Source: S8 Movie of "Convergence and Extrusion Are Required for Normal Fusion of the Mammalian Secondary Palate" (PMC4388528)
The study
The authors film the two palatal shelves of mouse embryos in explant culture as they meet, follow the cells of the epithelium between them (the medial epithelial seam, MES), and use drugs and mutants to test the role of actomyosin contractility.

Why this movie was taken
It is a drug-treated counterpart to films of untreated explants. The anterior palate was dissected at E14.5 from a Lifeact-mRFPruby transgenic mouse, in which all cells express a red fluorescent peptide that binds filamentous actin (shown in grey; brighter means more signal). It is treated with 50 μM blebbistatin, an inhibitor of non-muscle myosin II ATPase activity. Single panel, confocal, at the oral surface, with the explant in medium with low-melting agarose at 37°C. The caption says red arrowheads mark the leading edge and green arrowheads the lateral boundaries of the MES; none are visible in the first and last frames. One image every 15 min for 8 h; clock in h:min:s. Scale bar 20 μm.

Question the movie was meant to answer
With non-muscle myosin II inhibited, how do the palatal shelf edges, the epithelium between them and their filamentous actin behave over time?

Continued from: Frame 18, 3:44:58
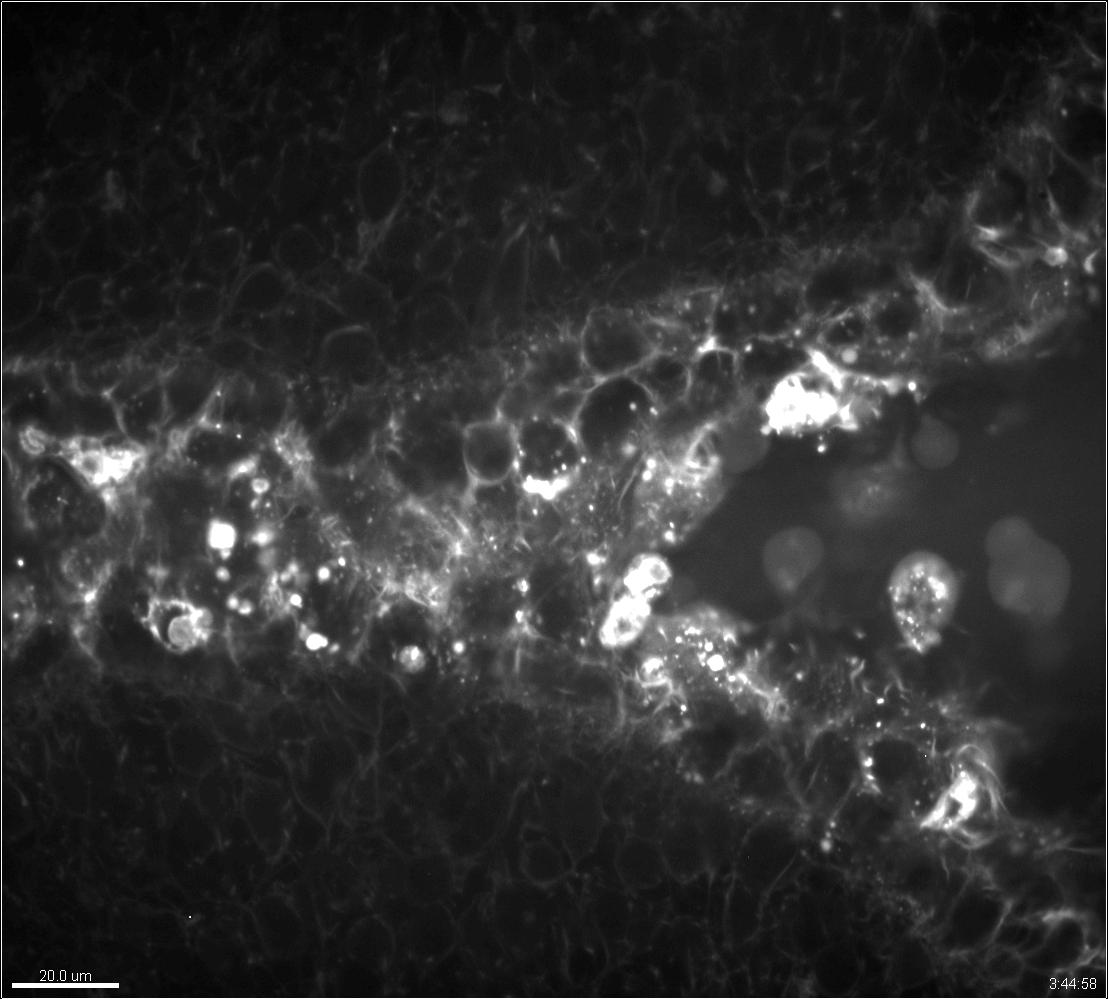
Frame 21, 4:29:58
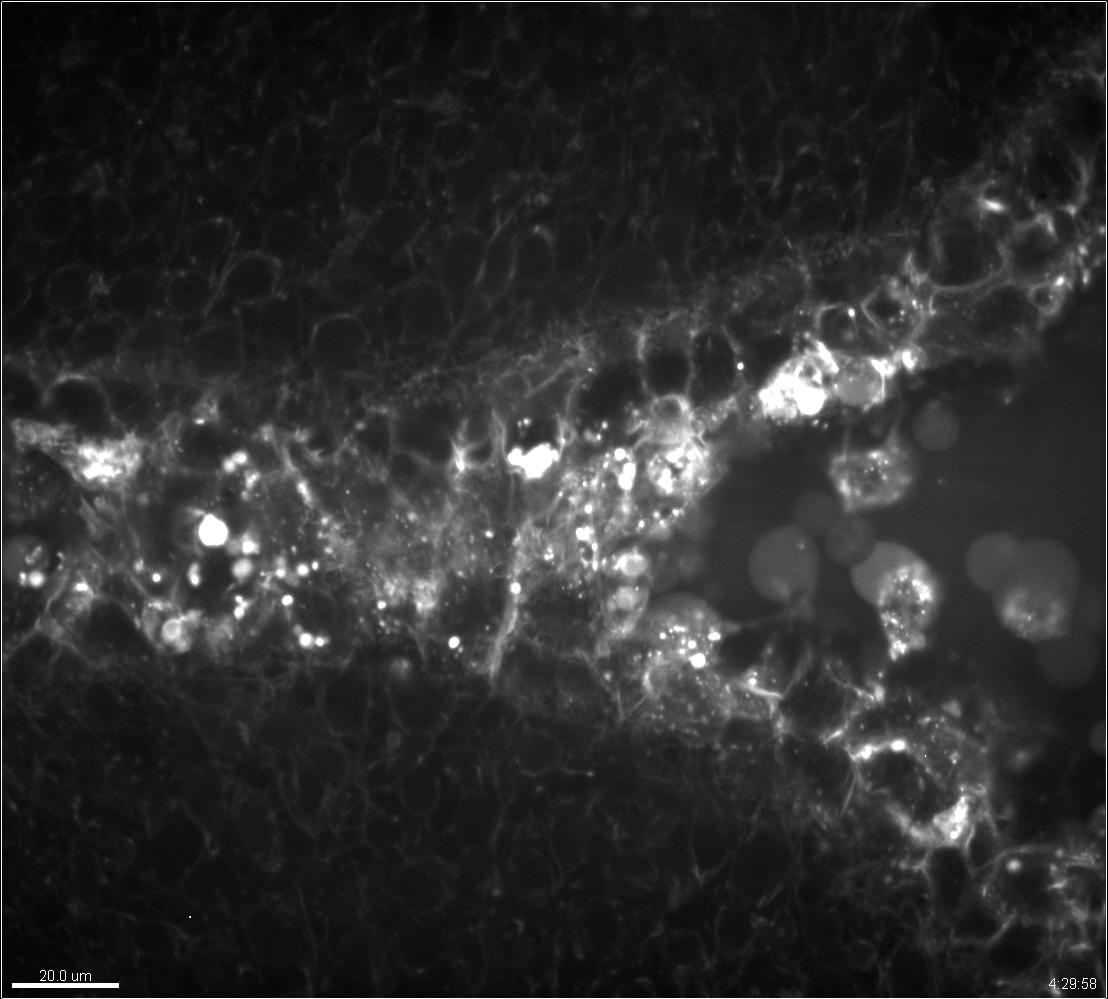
Cells at the gap surface are breaking down and swelling, while the bridge holds its extent along the gap and the narrow-side borders behind it barely move. The condensed pair at the bridge margin first draws together, then dims and loosens into several smaller, paler spheres by 4:29. That favours a dying cell fragmenting and losing F-actin over division. In the gap, the speckled round cell develops a smooth, actin-poor bulge that enlarges while its granular actin gathers on the opposite side. A similar dome rises on the lower margin. Blebs are usually driven by myosin pressure, so these are more likely passive swelling through a weakened cortex, though residual myosin is possible. A thin actin-containing strand also appears between that lower margin and a small body beside a pale sphere, an attachment stretched across part of the gap.

The collar around the persistent body has faded and its body looks smaller, so it may be degraded in place rather than expelled. An actin-rich strand strengthens across the lower bridge, perhaps a cell boundary or bundled filaments. On the narrow side the mesenchymal borders hold near 55–60 μm; only those beside the bridge margin close in, by about 7 μm. Actin can still organise, but without forming a thin seam.

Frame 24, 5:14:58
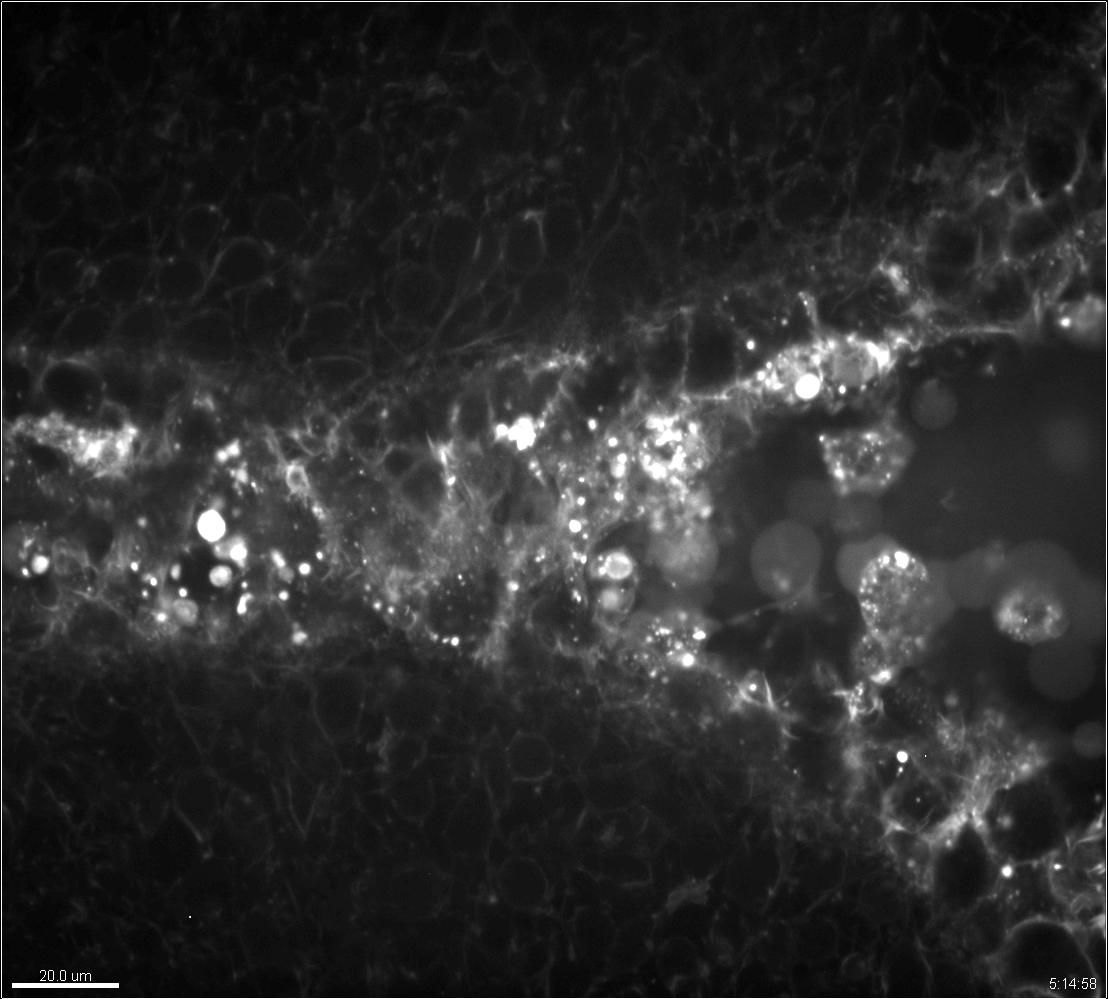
Surface cells keep swelling, dying and rebuilding actin at the gap, but none of this draws the shelves together: the mesenchymal borders beside the bridge do not measurably approach. At the bridge margin, a smooth body appears by 4:44 below a granule-packed cell, and granular signal then spreads down over it. The margin therefore fills locally by swelling, probably not by crawling. The smooth dome on the lower edge meanwhile fades. In the gap, the speckled cell's granular region widens and reaches the lower epithelium; its cortex may be reassembling, or the cell may have rotated.

The paired pale bodies at the margin now sit within a clearer oval outline, suggesting engulfment by a neighbour, though they could be contents of one swollen cell. The upper actin-rich mass loosens and flattens along the edge, so its earlier compaction was not one-way. On the lower shelf, an actin-rimmed hollow becomes a knot with radiating bundles. The strand across the bridge frays and dims, so it was probably a transient bundle.

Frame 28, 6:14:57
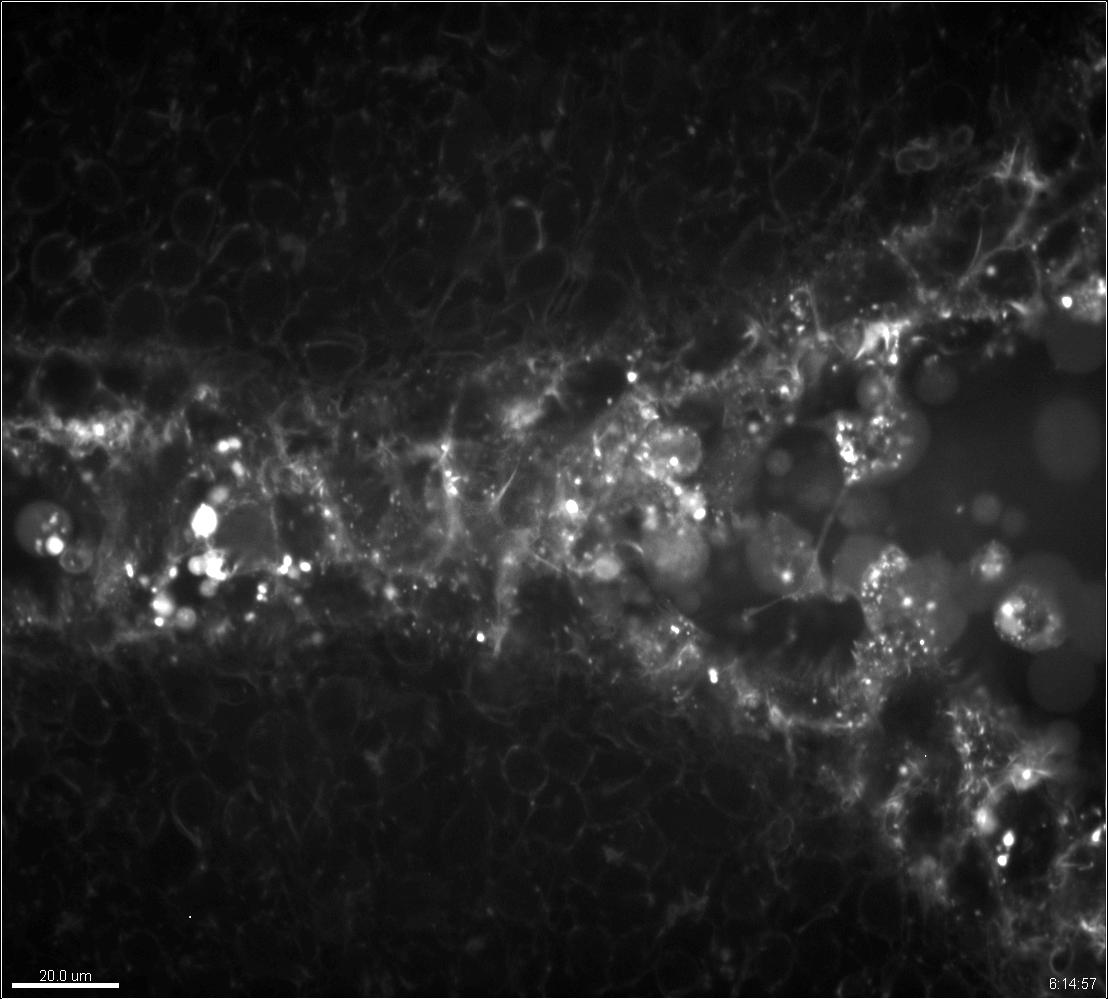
Cells in the gap are extending and linking through actin protrusions, while the epithelium beside them narrows slowly. A small triangular body beside the pale spheres, already joined by a beaded strand toward the lower margin, fades and then by 5:59 sends a thin F-actin process toward the speckled cell near the upper edge. By 6:14 this new strand spans about 20 μm and appears to reach that cell, while another arm meets the larger speckled cell on the lower edge. The older beaded strand meanwhile ends in a blunt tip short of the lower margin, as if it had let go. Such tethers fit protrusion with poor retraction, or drawn-out remnants of adhesions. They show no sign of hauling the edges inward.

A faint granular sheet spreads from the upper edge beside the bridge as the compact actin mass there disperses, suggesting surface cells are respreading or spilling debris. The granule-packed margin cell becomes a smooth sphere with granules to one side, again consistent with swelling.

The oval outline around the paired bodies disappears and only one, now dimmer, clearly remains. That leaves engulfment unproven. The mesenchymal borders come about 4 μm closer within the bridge and nearly 10 μm closer at its margin, while the mesenchyme behind them still drifts outward. The band is thinning, then, but not because the shelves are drawn together.

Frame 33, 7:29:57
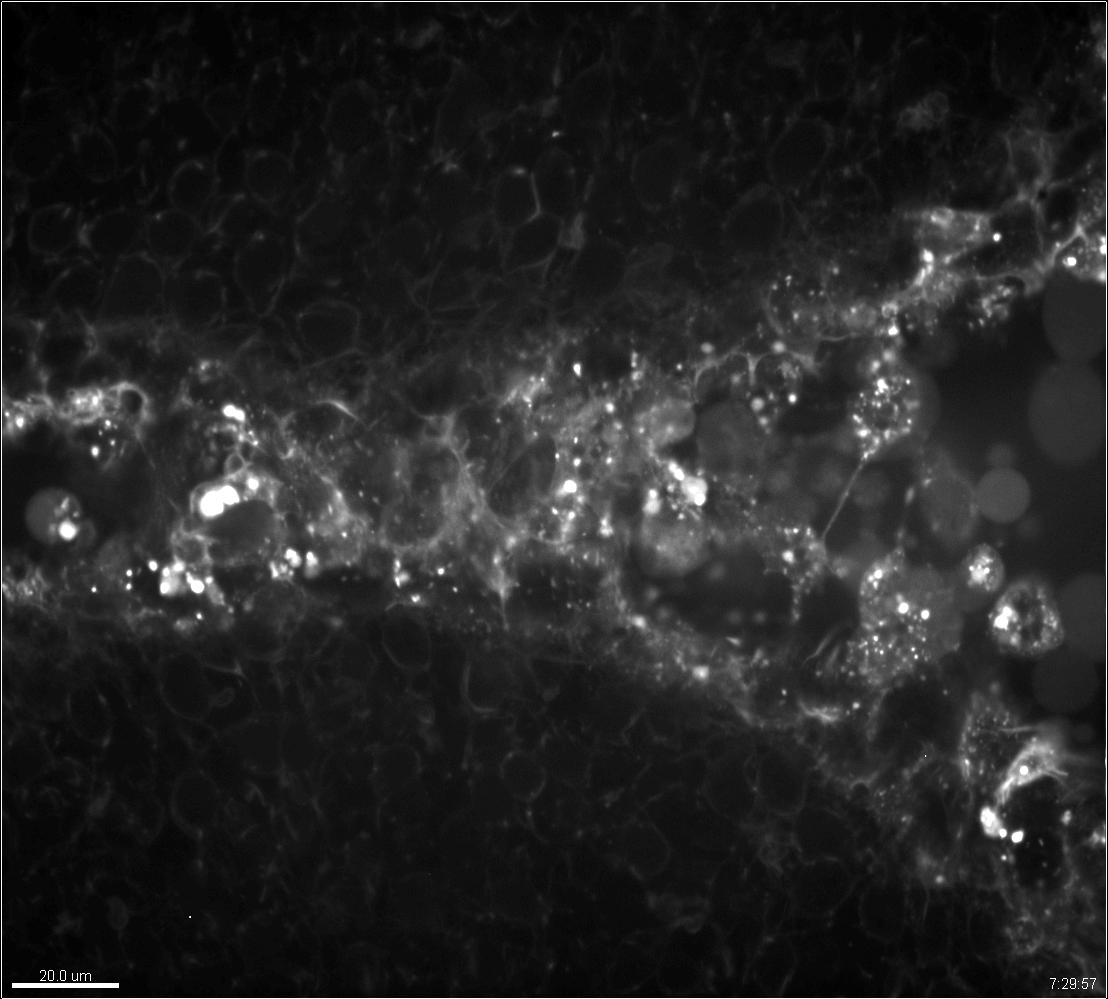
The epithelium keeps reorganising its actin and holding its dying cells, but still does not become a thin seam: the mesenchymal borders beside the bridge change by no more than about 3 μm in 75 minutes, close to what can be measured. In the filled channel, the bright condensed bodies cluster tightly against a smooth, actin-poor body instead of leaving. A thin actin ring about 7 μm across forms below them by 6:44, is sharpest at 6:59, then becomes less distinct. It could be a bleb rebuilding its cortex or a neighbour's phagocytic cup; membrane is not labelled.

Within the bridge, the upright actin bundle gives way to a network outlining rounded cells, so cortical assembly continues. On the far lower shelf, loose actin gathers into a thick crescent around a dark hollow.

The tether in the gap stays straight and roughly 20 μm long, while its lower arm disappears and the body there turns granular. That fits a passive link or retraction fibre better than a contracting cable.

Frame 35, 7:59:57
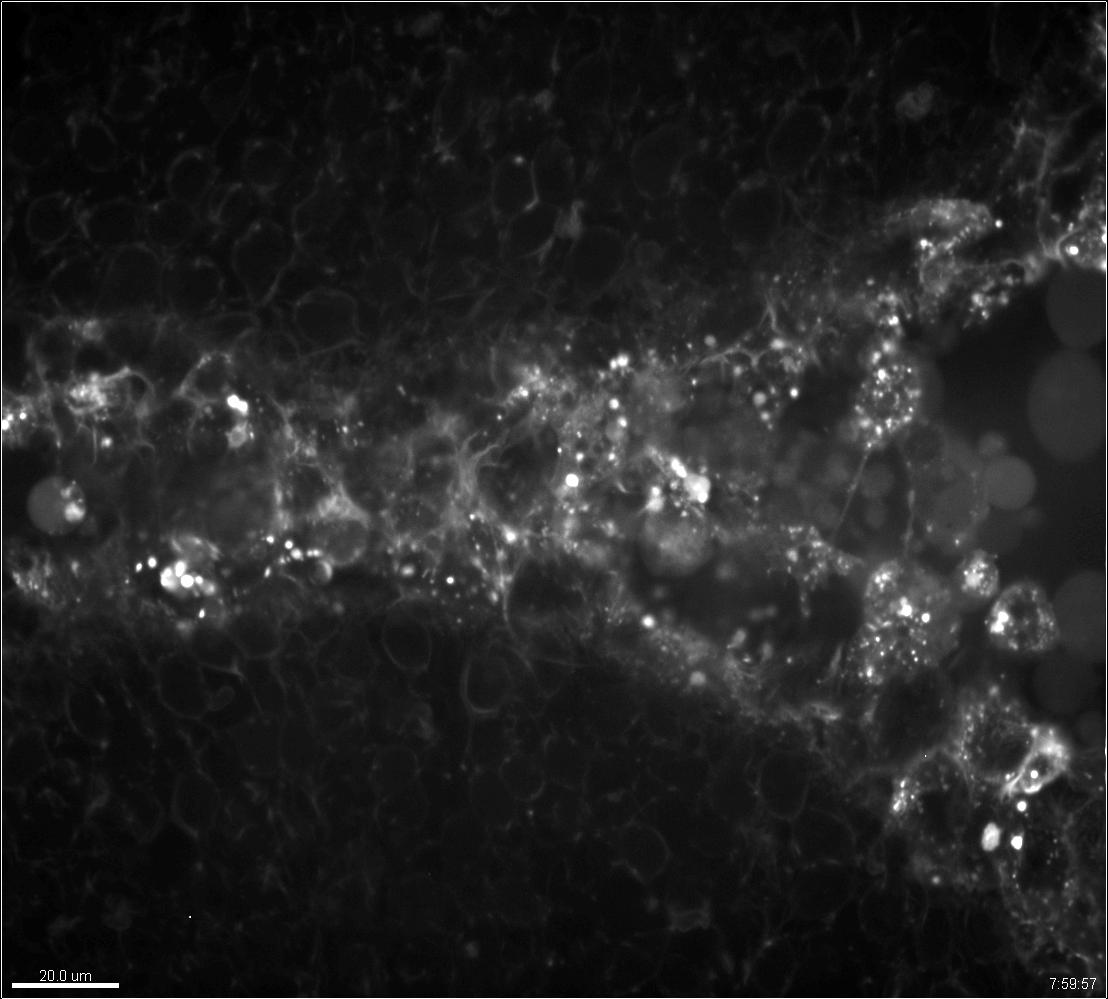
The epithelium ends the film still joined but as a thick band rather than a thin seam: the mesenchymal borders beside the bridge stay roughly 50–60 μm apart, with no measurable approach in this half hour. The condensed bodies and the smooth body they pressed against remain together at 7:44, then vanish by 7:59, leaving a dim space where the channel was filled. They may have burst, detached or left the focal plane, so my suggestion that the tissue was holding them no longer fits this group. The bright cluster along the lower edge stays.

Nearby, a cell acquires a rounded actin rim about 9 μm across, then a dense cap on one side, so cortical actin still reorganises. In the gap, the tether fades and a second thin strand is drawn out beside it, without pulling the edges inward.

Over eight hours, contact, protrusion and cell breakdown continued, and the epithelium beside the bridge narrowed by roughly a third from about 80–85 μm, even as the mesenchyme behind it shifted outward in both shelves. No smooth-edged, orderly seam and no long actin cable formed. This is consistent with a need for myosin II contractility in ordered convergence, though some narrowing proceeded without it or with residual activity. Drug or light toxicity could contribute.

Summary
The palatal shelves normally fuse when their epithelia adhere, merge into a seam and clear it, and myosin II pulling on actin is a candidate driver. Under blebbistatin, the epithelia made contact early. At 0:00 they were mostly separate at the oral surface, with clear cortical actin, although a companion film 5 μm deeper in what looks like the same explant already showed contact. By 1:14 actin-rich cells, probably periderm, had spread into the gap and bridged it. By 2:59 the narrow side was largely filled, but the wide-side margin had receded. Surface cells rounded, became granular and swelled, and by 5:14 the gap held speckled cells and pale spheres. Thin tethers joined cells there, yet the wide gap stayed open.

The epithelial band narrowed slowly. The mesenchymal borders beside the bridge went from about 80–85 μm apart at 0:00 to 65 at 2:59, 55–60 by 5:14 and 45–60 at the end; at the bridge margin they went from about 100 to 62, nearly all by 6:14. The shelves themselves were not drawn together: mesenchyme behind the borders shifted about 20 μm outward in each shelf after 0:15. Tissue spreading, or tissue rising through the focal plane, may therefore account for part of the narrowing.

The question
With myosin II inhibited, the shelf edges touch and bridge locally (0:00 to 1:14), but the leading edge makes no sustained advance along the wide gap (2:59 to 7:59). The epithelium between the shelves narrows by about a third and remains a thick, irregular band. Its F-actin keeps assembling protrusions and transient bundles, while continuous cell outlines give way to puncta and granular bodies (5:14, 7:59). The paper's untreated surface film differs. Bright multicellular actin cables line both edges from the start, the gap fills along its length within about an hour, and by 5 to 7 hours the cells form a compact band, roughly 30–40 μm wide in most places, bounded by straight actin cables. No such cables form here. The comparison supports a role for contractility in cable assembly and ordered convergence, as does seam retention in myosin II mutants [PMC9188751]. Narrowing itself is not abolished: 5 μm deeper, the treated band thins from about 70 to 35 μm. Proof is limited by one explant per condition, differing starting geometry, no measure of residual myosin activity and no epithelial marker.

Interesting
First, mesenchymal F-actin changes from a fibrous meshwork at 0:00 to many separate, rounded cell outlines by 7:59. The deeper film changes likewise, so a focal shift alone is unlikely. These cells may lose processes or matrix tension without myosin II, which could also let the shelves spread outward. In the untreated film both shelves drift together with no clear outward spread, but its mesenchyme is too dim for a firm comparison. I am confident of the change but not its cause. Vehicle controls and deletion of myosin II only in mesenchyme would test it.

Second, large, smooth, actin-poor spheres accumulate in the gap, especially by 5:14 and 7:59. They may be swollen dying cells or detached blebs holding soluble reporter. Smooth rounded bodies also lie in the untreated gap at its first frame, so shedding them is not specific to the drug; here they persist because the gap never closes. Blebbistatin is cytotoxic in long experiments, toxic under blue light and poorly soluble above 10 μM [PMC4886532], so toxicity and a falling effective dose both matter at 50 μM. Membrane and death dyes, inactive blebbistatin and a soluble, photostable analogue would separate these.

Third, thin actin strands link cells across the gap from about 4:00, and one ends in a blunt tip short of the lower margin by 6:14. They could be retraction fibres left by poor retraction, or active adhesive protrusions. My confidence is low. Laser cutting would test tension, and membrane and E-cadherin labels would test adhesion.

